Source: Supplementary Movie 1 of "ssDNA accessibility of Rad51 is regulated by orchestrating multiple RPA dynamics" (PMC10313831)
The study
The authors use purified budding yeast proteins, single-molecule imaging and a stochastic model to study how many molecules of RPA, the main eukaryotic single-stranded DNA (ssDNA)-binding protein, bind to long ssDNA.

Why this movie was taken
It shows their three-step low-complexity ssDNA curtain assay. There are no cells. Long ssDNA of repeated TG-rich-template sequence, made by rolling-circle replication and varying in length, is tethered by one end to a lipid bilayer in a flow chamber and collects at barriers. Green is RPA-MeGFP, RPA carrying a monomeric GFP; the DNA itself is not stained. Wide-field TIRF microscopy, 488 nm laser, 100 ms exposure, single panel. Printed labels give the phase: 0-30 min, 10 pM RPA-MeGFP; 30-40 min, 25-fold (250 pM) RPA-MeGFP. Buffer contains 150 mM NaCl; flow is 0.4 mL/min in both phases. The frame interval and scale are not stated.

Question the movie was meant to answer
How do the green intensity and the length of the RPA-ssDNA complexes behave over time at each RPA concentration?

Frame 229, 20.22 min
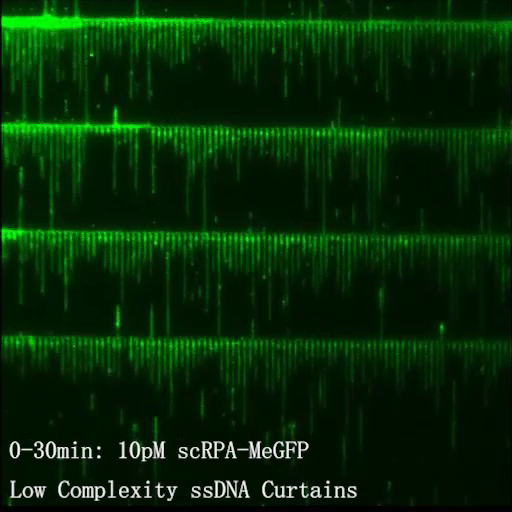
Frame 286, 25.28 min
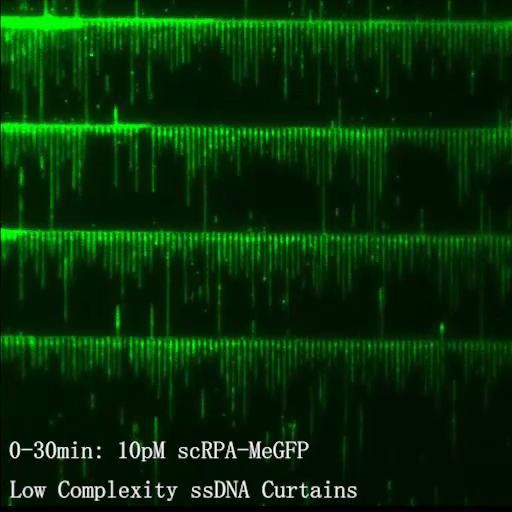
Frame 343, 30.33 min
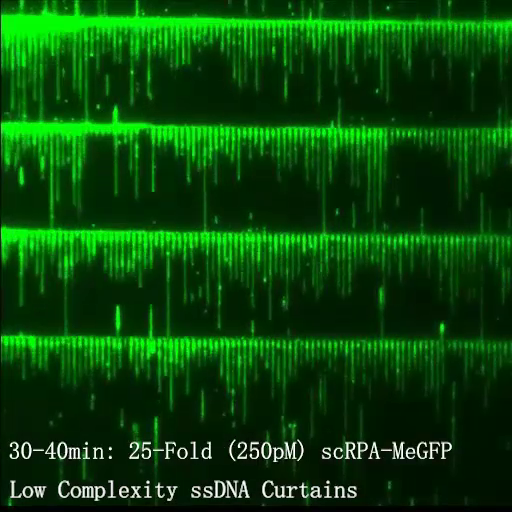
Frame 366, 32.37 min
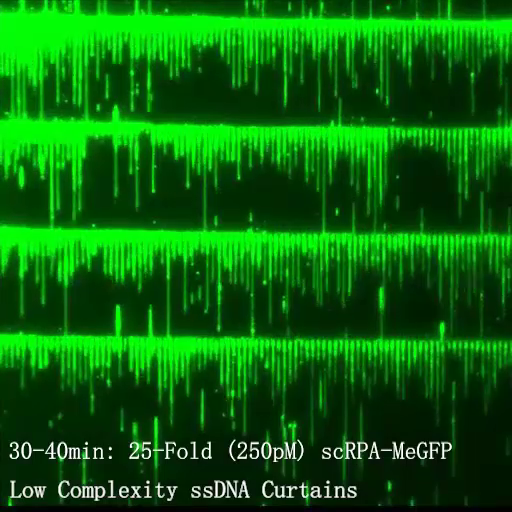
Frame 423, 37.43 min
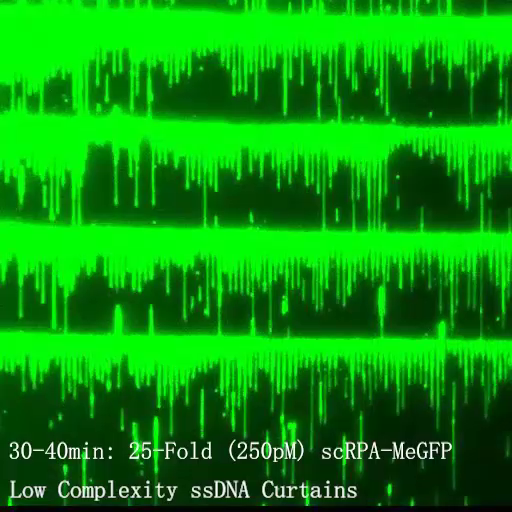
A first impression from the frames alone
RPA loading and DNA extension are uncoupled late at 10 pM, then become coupled at 250 pM. Seen: from about 20 to 28 min strands brighten without typical length change. After about 29.1 min they brighten and lengthen together, by 12-17% at about 32 min and roughly a fifth by about 36 min in longer strands. A stuck-tip strand brightens without its end advancing, so better visibility alone is a poor explanation. Inference: extension may rise only above a threshold coverage, when neighbouring RPAs stiffen the DNA or the last folds open. Alternatively, each added RPA-MeGFP raises hydrodynamic drag, so flow pulls the chain straighter without any change in binding mode. These explanations predict different flow dependence.

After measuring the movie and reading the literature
DNA lengthens with RPA loading at both doses
In this movie, DNA strands get longer roughly in proportion to how much RPA binds, slowly at the low dose and quickly at the high dose, so the apparent switch from no stretching to stretching needs no threshold.

The lead says RPA loading and DNA lengthening are unlinked late at 10 pM and become linked at 250 pM, suggesting a coverage threshold or drag.

What cannot be tested comes first. There is one field, one flow rate, display-scaled 8-bit values and no separate DNA-end label, so cause is out of reach. The evidence for slow lengthening at 10 pM is also modest: 11 of 14 strands lengthened, sign test p = 0.057, and one regression found no 10 pM coupling.

The lengthening at 250 pM is sound. By 32-33 min 14 of 14 strands are longer, median 14%, and by 35-39 min 13 of 13 measurable ones, median 22%. It is not brighter display: brightening earlier profiles 2.5-fold leaves the measured tip unmoved, a synthetic 5% stretch is recovered, and one pinned strand more than doubles in brightness without advancing before it springs free.

The claim of no length change at 10 pM does not hold up in window medians. Between about 20 and 28 min the median strand lengthens 2.7% (95% interval 0.9 to 5.4), and 5.6% over the longer span. Among the eight strands that clearly fall back when flow stops, seven and eight lengthened respectively. On tips that fluctuate, one to four pixels are easy to miss. The gain, fractional lengthening per fractional brightening, is 0.12 (0.04 to 0.18) at 10 pM and 0.087 (0.056 to 0.156) at 250 pM, and is higher at 250 pM in exactly 7 of 14 strands. I weigh the contrary regression less because its points are dominated by tip fluctuation and include the dip at the buffer switch. A moderate change in gain remains possible.

The source paper plots this experiment. Its 25-fold length curve drifts slightly longer before the switch, dips, then rises; other dose curves look flat before it. Its dose series shows no low-coverage threshold by eye. On structured M13 DNA the 10 pM phase is flat and the later rise far larger, so the reading here applies only to this low-complexity DNA. The authors explain length by naked, 30-nt and 20-nt regions. Deleting the WH domain lengthens the complex with no significant change in intensity, and RPA lengthens ssDNA at fixed force elsewhere, so drag alone is unlikely, though a share is untested.

I score the finding low: the lengthening is real and published; the uncoupling is not supported.

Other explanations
1. Coverage threshold (stiffening by neighbours or last folds opening). For: a check regression; on M13 ssDNA, which has secondary structure, length is flat at 10 pM then rises about 250%. Against: 10 pM gain is nonzero and not lower; the repeat sequence here was chosen to limit folds; dose series shows none. About 10%.
2. Visibility only. Against: scaling test and one pinned strand. Under 2%.
3. Drag of RPA-MeGFP. For: flow-stretched assay; proportionality does not exclude it. Against it as sole cause: at 10- and 25-fold, RPA lacking the WH domain shows no significant intensity difference from wild type at 150 mM NaCl but is significantly longer, and salt does the same; RPA lengthens ssDNA at fixed 7.4 pN. Not tested here; sole cause about 5%, partial contribution about 30%.
4. Flow disturbance at the switch: a brief shortening (Fig. 2e), not an 8-min rise. Under 2%.

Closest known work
Nearest: PMC10313831 (source, opened): same experiment; reports and models the joint rise, without plotting length against intensity. 
PMC4365408 (opened, passages): RPA lengthens and stiffens a 576-nt ssDNA at constant force, graded with concentration, Hill coefficient 0.84. Same: graded lengthening without cooperativity. Differs: force held, nM doses, no flow or GFP.
PMC3912175 (opened, passages): ssDNA curtains with RPA-eGFP, RPA needed for extension under flow; no length-versus-loading at pM doses.
PMC10450186 (opened, passages): RPA binding mode depends on concentration; no flow extension.
Schaub et al. 2018, cited in the peer review file (1.84-fold stretch by saturating human RPA): not found in PMC search, not opened.
Left as new: only the per-strand gain comparison between phases, a null result.

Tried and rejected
Per-strand regression, contrary result, kept in the report but weighed less. Bright tip x=264 as end label: does not retract. Flank-subtracted intensity: negative in crowded regions, replaced by gap background and tip-step height. Drift: at most 0.5 px. Repeated frames: none. Flow-off test for free strands: 8 of 14 pass, one of them (x=148) on a raw drop with an unusable background. A check failed with a script error and was rerun as a check.

